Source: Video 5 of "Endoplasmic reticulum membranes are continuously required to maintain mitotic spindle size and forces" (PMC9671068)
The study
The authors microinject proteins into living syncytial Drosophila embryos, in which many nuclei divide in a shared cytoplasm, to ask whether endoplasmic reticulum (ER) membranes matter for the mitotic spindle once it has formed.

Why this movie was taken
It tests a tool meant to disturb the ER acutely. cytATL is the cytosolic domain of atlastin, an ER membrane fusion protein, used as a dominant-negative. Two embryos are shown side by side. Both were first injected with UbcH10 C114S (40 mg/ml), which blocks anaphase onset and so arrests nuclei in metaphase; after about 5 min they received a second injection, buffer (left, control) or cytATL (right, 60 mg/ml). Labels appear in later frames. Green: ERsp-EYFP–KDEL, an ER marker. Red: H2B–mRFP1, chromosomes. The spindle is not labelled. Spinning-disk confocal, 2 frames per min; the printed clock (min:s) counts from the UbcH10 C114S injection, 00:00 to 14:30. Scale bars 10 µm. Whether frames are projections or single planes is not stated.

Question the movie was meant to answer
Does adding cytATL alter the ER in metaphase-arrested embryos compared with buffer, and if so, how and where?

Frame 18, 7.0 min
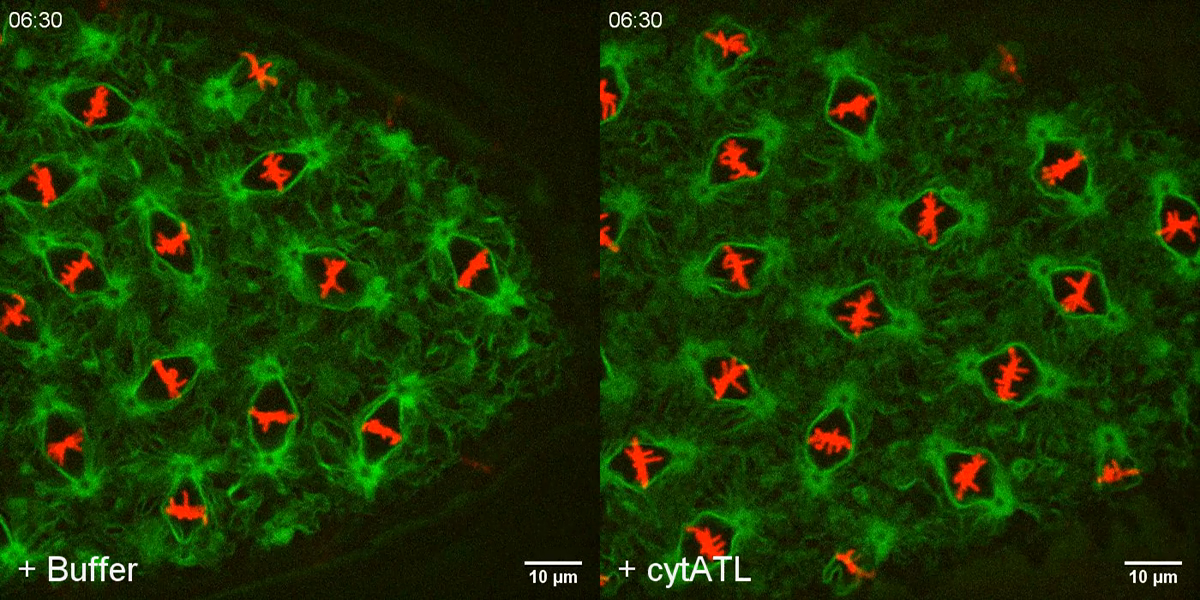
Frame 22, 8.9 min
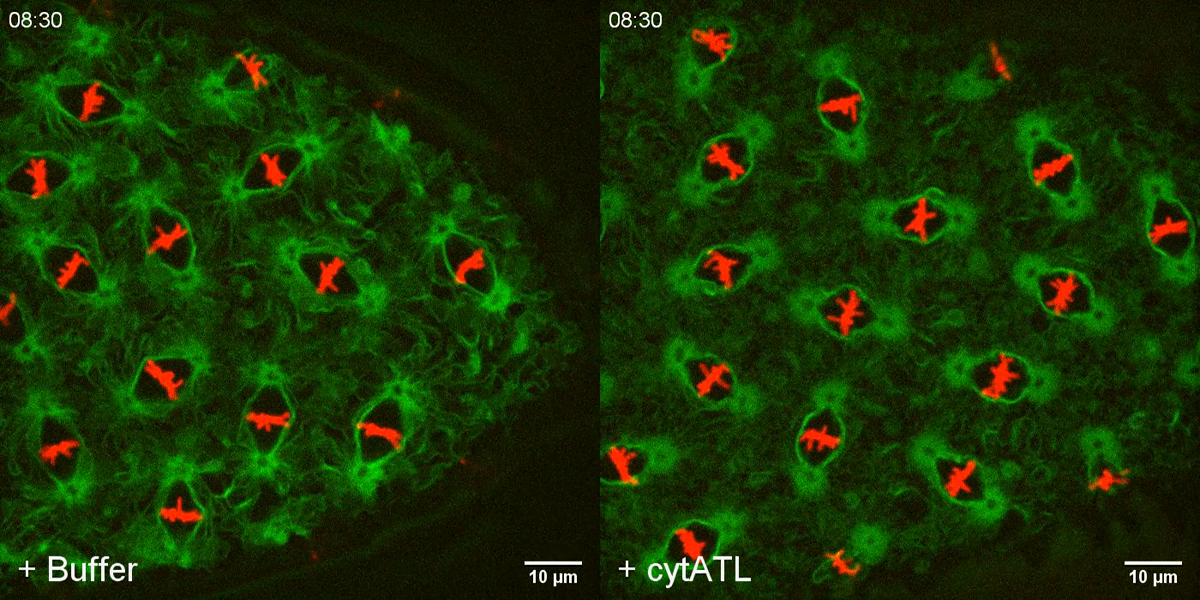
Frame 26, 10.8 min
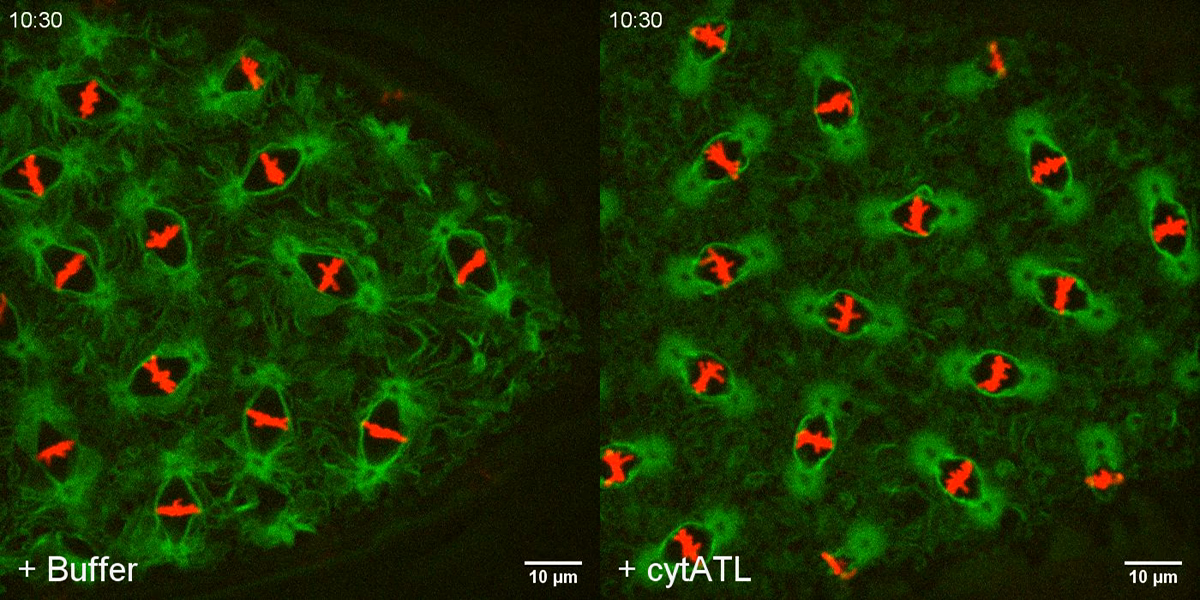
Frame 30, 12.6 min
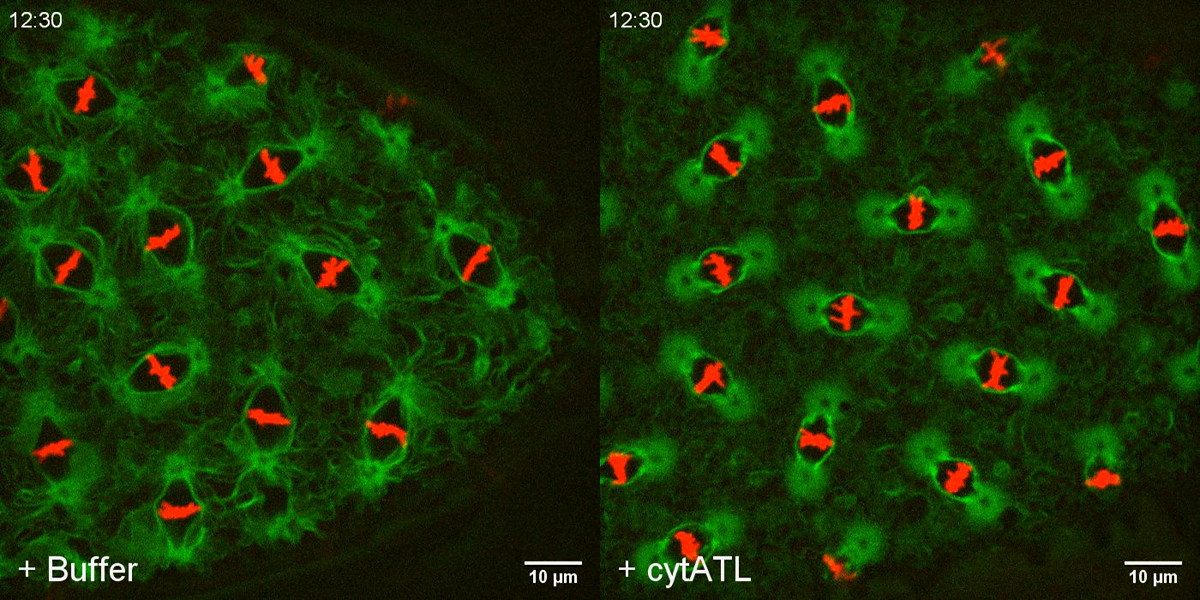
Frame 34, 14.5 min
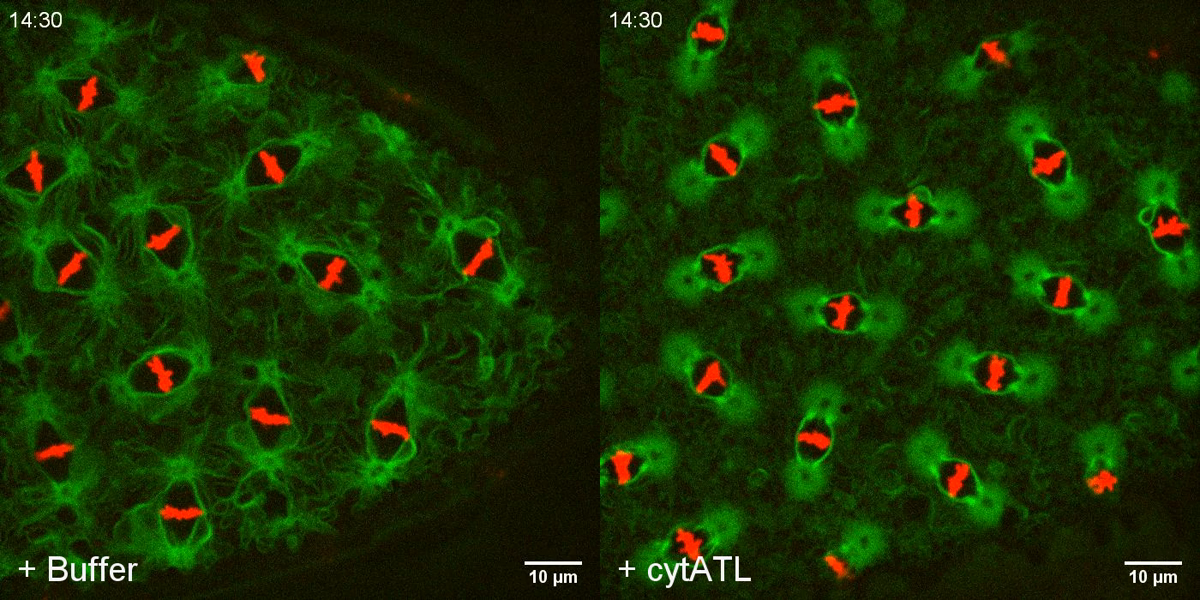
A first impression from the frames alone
The spindle envelope closes in from the poles while the dark polar centres move far less. Seen: cytATL clear zones become short and round, and KDEL signal fills space between each dark centre and the plate, often brightest where the rim joins the collar; the pole centres move together much less than the zone shrinks. Control zones remain longer. Inference: the spindle body may detach or recede from its centrosomes, ER may invade the pole region, or envelope membrane no longer needed around a smaller zone may drain into the collars and help feed them. The last possibility makes the rim a source of collar membrane as well as a bystander.

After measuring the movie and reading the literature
ER fills the gap as spindles leave centrosomes
When ER fusion is blocked in arrested fly embryos, the spindle body shrinks away from its centrosomes and ER occupies the space left between them; the paper already reports the shrinkage and detachment and draws the ER-filled gap in its graphical abstract.

In a normal arrested fly spindle, ER wraps the spindle body and separately coats each centrosome, with an ER-poor passage between (Fig S2). The first reader saw the ER-free space shrink from its ends after cytATL while the dark centres of the polar collars lagged behind.

What cannot be tested here comes first: these movies do not show what causes detachment, whether ER pushes or follows, or whether any membrane seals the neck.

The geometry is real in the embryos measured, one per condition per movie. In Video 5 the ER-filled stretch between dark centre and clear zone widened in 9 of 9 paired cytATL spindles. A detector applied to both panels found widening in 21 of 22 cytATL half-spindles (+0.79 um) and 13 of 20 in buffer (+0.07 um). In Video 6 it widened in 15 of 17 cytATL spindles and 4 of 9 buffer spindles; 8 of 34 cytATL half-spindles did not widen. Two details fail. In Video 5 the centres moved about 60% as much as the zone, and the zone narrowed in proportion, so it did not become rounder. Zone widths also differed between embryos before the second injection.

Tubulin in Video 6 gives the meaning. The dark centres examined hold the tubulin dots of the poles. The spindle tip moved inward in 31 of 34 half-spindles and the ER front in 30 of 34, about 1 um each, while the dots' median shift was 0.08 um. In a fixed stretch of the gap, ER rose from 33 to 63 as tubulin fell from 0.84 to 0.37 of body level. Against a simple story, buffer tips also drifted inward in 15 of 18 half-spindles, and the local tubulin minimum fell no more in cytATL than in buffer. The order of tip and front is unresolved at two frames per minute.

The plainest reading is that the spindle shortens and detaches while its ER envelope stays with its tip. ER closing the neck first remains possible. The idea that rim membrane drains into the collars gains little support: fixed regions beyond the poles gain no signal, and rim loss does not predict collar gain, although a minor contribution is not excluded.

The source already has the substance: smaller exclusion zone (Fig 3F), smaller spindles and detachment of 1.2 versus 0.4 um (Fig 4), the R192Q control (Fig S5), and a graphical abstract that draws the ER-filled gap. The time course is the small remainder. Worm work proposing atlastin-dependent fusion of centrosomal and nuclear membranes makes the neck a sensible place to look, but nothing here establishes that mechanism.

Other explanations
1. ER enters or seals the pole neck first and parts the body from the centrosome. About 0.12. For: ER rises where tubulin falls; median half-time of the front is 1 frame earlier. Against: the spread spans zero, so no lead is shown. Not excluded.

2. Rim membrane drains into the collars and feeds them. About 0.08 as a main source. For: Video 5 mid-plane perimeter falls 32 to 22 um while the near-pole sum rises; fixed boxes lose less signal in cytATL than in buffer. Against: that sum gains area as the zone recedes; fixed boxes beyond the poles do not gain (Video 5: 55.9 to 50.6, Video 6: 30.8 to 31.5); perimeter loss does not predict collar gain (r = -0.18, 9 spindles); Video 6 collar texture falls before most perimeter loss, then partly returns. Paper: no change in mean polar intensity (Fig 3D). A photoconversion test is needed and cannot be run here.

3. Focus shift or tilt. About 0.03. Against: present in two cytATL embryos, absent from both buffer panels; the paper measures the middle plane of each nucleus, 10 embryos.

4. Inert concentrated protein. About 0.03. Against: R192Q leaves exclusion area and spindle length unchanged in 8 embryos; its width fell slightly within group (Fig S5D-F). No R192Q movie to measure.

5. Long arrest alone. About 0.03. For: buffer tips also drift inward. Against: the buffer gap does not widen (4 of 9 spindles; 13 of 20 halves in Video 5, +0.07 um).

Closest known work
Nearest is PMC9671068 (source, opened): same experiment; smaller exclusion zone, smaller spindle, MTOC detachment, and a drawing of the ER-filled gap. Left over: the time course of ER and tubulin in the gap and how far centrosomes move.

PMC10690056 (opened at search terms): Rab1 loss in fly syncytium gives excess ER at poles, ER in the mitotic space and mini-spindles. Differs: a defect from spindle assembly, tied to poor centrosome maturation.

PMC13405190 (opened at search terms; preprint): ReepB loss deforms the spindle envelope and impairs elongation. Differs: chronic knockdown, other protein.

PMC13380966 (opened at search terms): C. elegans centriculum fuses with nuclear membrane remnants, possibly through atlastin; dense spindle microtubules form where fused. Suggests a mechanism; no acute detachment.

PMC12495482 (opened): ER forced into the worm meiotic spindle increases width, not length; a different response.

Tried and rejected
- First dark-centre tracking in Video 5 buffer: many crosses in spindle tips, discarded and replaced by a detector restricted to beyond the ER front.
- Collar sum near the centres: grows partly because the excluded zone shrinks; replaced by fixed boxes.
- Video 6 buffer tracks 9 and 10: striped, failed kymographs. They entered the buffer medians of; removed in the per-half and per-spindle counts of a check, which leave front median -0.18 um and dot -0.12 um. The fixed-stretch profiles still include them.
- Buffer dot-to-tip of 0: the threshold reaches the dot because tubulin is continuous, so it is not a distance.
- Tubulin minimum as a measure of detachment: its fall was not larger in cytATL than in buffer.
- Rounding of the zone as a general feature: absent in Video 5.

